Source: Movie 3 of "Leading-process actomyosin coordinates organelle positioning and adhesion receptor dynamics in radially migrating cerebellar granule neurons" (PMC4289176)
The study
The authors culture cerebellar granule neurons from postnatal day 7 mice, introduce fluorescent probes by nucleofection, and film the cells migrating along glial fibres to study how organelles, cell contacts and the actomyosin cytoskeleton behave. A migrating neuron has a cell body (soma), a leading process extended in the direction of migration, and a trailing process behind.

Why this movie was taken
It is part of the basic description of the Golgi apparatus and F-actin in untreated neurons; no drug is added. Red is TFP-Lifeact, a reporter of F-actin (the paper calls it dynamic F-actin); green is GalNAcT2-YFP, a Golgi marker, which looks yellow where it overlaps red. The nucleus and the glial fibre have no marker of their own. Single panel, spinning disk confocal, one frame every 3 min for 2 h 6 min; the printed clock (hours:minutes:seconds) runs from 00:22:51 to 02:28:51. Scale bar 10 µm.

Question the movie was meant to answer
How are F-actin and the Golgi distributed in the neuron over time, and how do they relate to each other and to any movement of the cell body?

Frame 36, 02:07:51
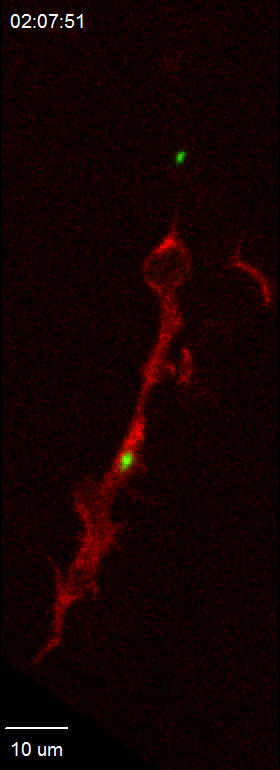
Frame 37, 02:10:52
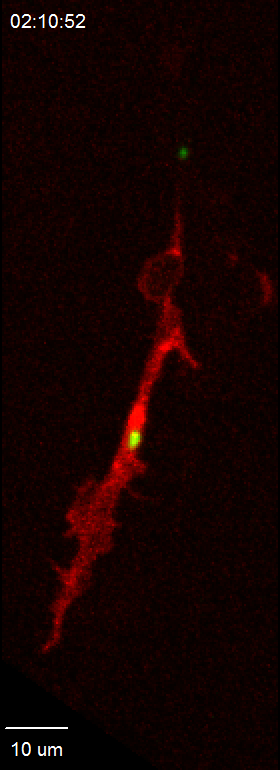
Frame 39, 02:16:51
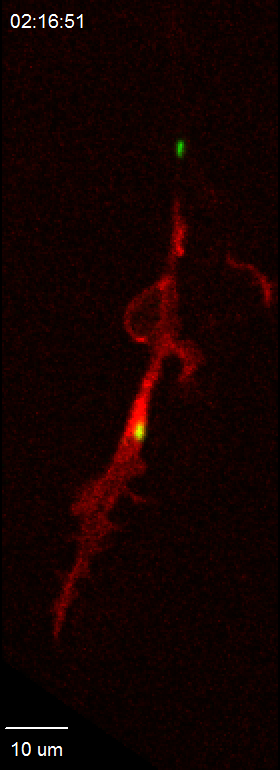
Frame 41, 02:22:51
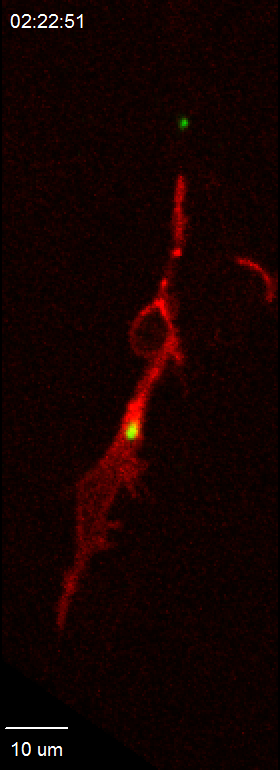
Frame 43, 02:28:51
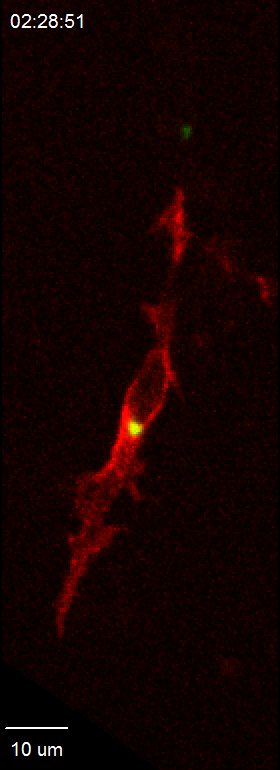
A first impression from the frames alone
The presumed nucleus bypasses an anchored branch point as a lateral bulge beside a continuous cytoplasmic strand. Seen: during the run the round soma sits off axis, on the side opposite the branch. Actin-containing cytoplasm runs beside it from trailing process to neck (frames 38-40). At frame 41 the strand is a bright, fairly straight edge from the rear vertex of the soma to the branch base. By frame 43 the bulge has realigned into a spindle and most of the branch lies beside or behind it. Inference: the nucleus may move along one side of a through-going actin strand rather than being threaded symmetrically through the neck, with the pinned branch base displacing it sideways. The strand could be a load-bearing cable or simply displaced cytoplasm. Nucleus and glial fibre are unlabelled, so steric displacement by the fibre is also possible.

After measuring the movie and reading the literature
Cell body sidesteps a side branch
In one young cerebellar neuron, the round part presumed to hold the nucleus swung about 3 to 4 micrometres to one side of a continuous actin-containing strand while passing a side branch, then lined up again within about 15 minutes; what causes this is untested.

A migrating granule neuron moves a bulky cell body along a much thinner process. Here that process carries a side branch, and the soma passes it on one side rather than along the axis. This is one passage in one cell. The tests that would show a cause (cutting the branch, labelling the glial fibre and nucleus, imaging depth, measuring recoil) cannot be run on this movie.

The sideways move is real. The soma was centred within 0.15 µm in frames 20, 24 and 27. Its offset away from the branch then rose to 1.65, 2.95 and 3.93 µm at frames 37-39, fell to 2.79 and 1.20, and was nearly gone by 42-43. The frame 39 peak may be inflated because the branch joins the process where the axis was measured; about 3-4 µm is the safe statement. Beside the soma an unbroken strand links trailing process to branch base in frames 38-40. That flank carries signal 2.6-3.4 µm wide, against 0.8-1.6 µm earlier. By frame 43 the soma is a spindle with the branch on its rear flank. There is no sign of a splice or bleaching.

Several measurements go against a stronger reading. A smaller offset of 0.5-0.9 µm preceded contact in all five measured frames from 30 to 36. The opposite rim was brighter than the strand in frame 38, and the strand was only 15-20% brighter in 39-40, so a cable is not shown. The branch root looks fixed by eye in frames 24-40, but automatic tracking was too noisy to prove it. The soma pauses beside the branch, but it also stalled from frames 20 to 37, well away from it.

Other untreated cells count against branch specificity. By eye, 4 of 5 opened movies (2, 21, 25, 27) show off-axis somata and 2 of 5 a flank strand, while none shows a comparable branch being passed. In Movie 21 the soma lies on the outside of its bend, opposite to here. I therefore give a branch-held corner about 50% and ordinary eccentric placement or the glial fibre about 40%.

The source paper uses this movie for Golgi and actin. Figure 1E contains frame 40 without comment, and 1F keeps only position along the axis. The nearest paper opened, PMC11310688, treats granule-cell nuclei as manoeuvring along microtubule tracks. What remains possibly new is this single example of a sideways pass at a branch; the literature search was limited.

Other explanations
(1) Ordinary eccentric soma placement, or displacement by the unlabelled glial fibre, independent of the branch (about 40%). FOR: off-axis somata in 4 of 5 other movies, flank strand in 2 of 5; offset begins before contact; source Figure S4 draws the soma on one side of the fibre. AGAINST: in this cell the large offset coincides with passing the branch and is gone two frames later. (2) Load-bearing actin cable guiding the nucleus (about 7%). FOR: unbroken in 3 of 3 frames, and a bright flank in 41-42. AGAINST: in frame 38 the opposite rim is brighter (111 against 96), in 39-40 the strand is only 15-20% brighter, and it is broad and diffuse; no force data. (3) Projection artefact, with the process above or below the soma (about 3%). Methods give 10 µm stacks of 13 sections; whether the movie is a plane or projection was not found. AGAINST: strand and dark interior lie side by side in XY; their depth remains unknown.

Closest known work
Nearest opened: PMC11310688 (keyword passages). Same: mouse cerebellar granule cells, nucleus moved along perinuclear microtubule tracks, rotation thought to help it manoeuvre through narrow or crowded space. Differs: microtubules and motors, no actin strand, branch or sideways pass in the passages read. Left as possibly new: one example of a soma passing a side branch on the opposite flank beside an actin-containing strand. PMC7080992 (review, keyword passages): off-centre forces rotate granule-cell nuclei; no branch bypass in passages read. PMC5331215 (keyword passages): actin and drebrin layer in the granule-neuron leading process; no lateral bulge in passages read. PMC4289176 (source, opened): same movie; somata slide past adhesions. PMC7642122 (search abstract only, not opened): interneuron branching and nucleokinesis. PMC2712810: not available.

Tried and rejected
Splice, repeats, bleaching: no sign. Whole-soma mask: failed in the key frames, replaced by rim-ray fit. Automatic branch-root tracking: too noisy to show anchoring. Actin cable: strand not consistently brighter than the opposite rim. Branch specificity: not supported by other movies. A pause caused by the branch: rejected as evidence, because the soma also stalled from frames 20 to 37. Nuclear check: Movie 1 has no actin label.

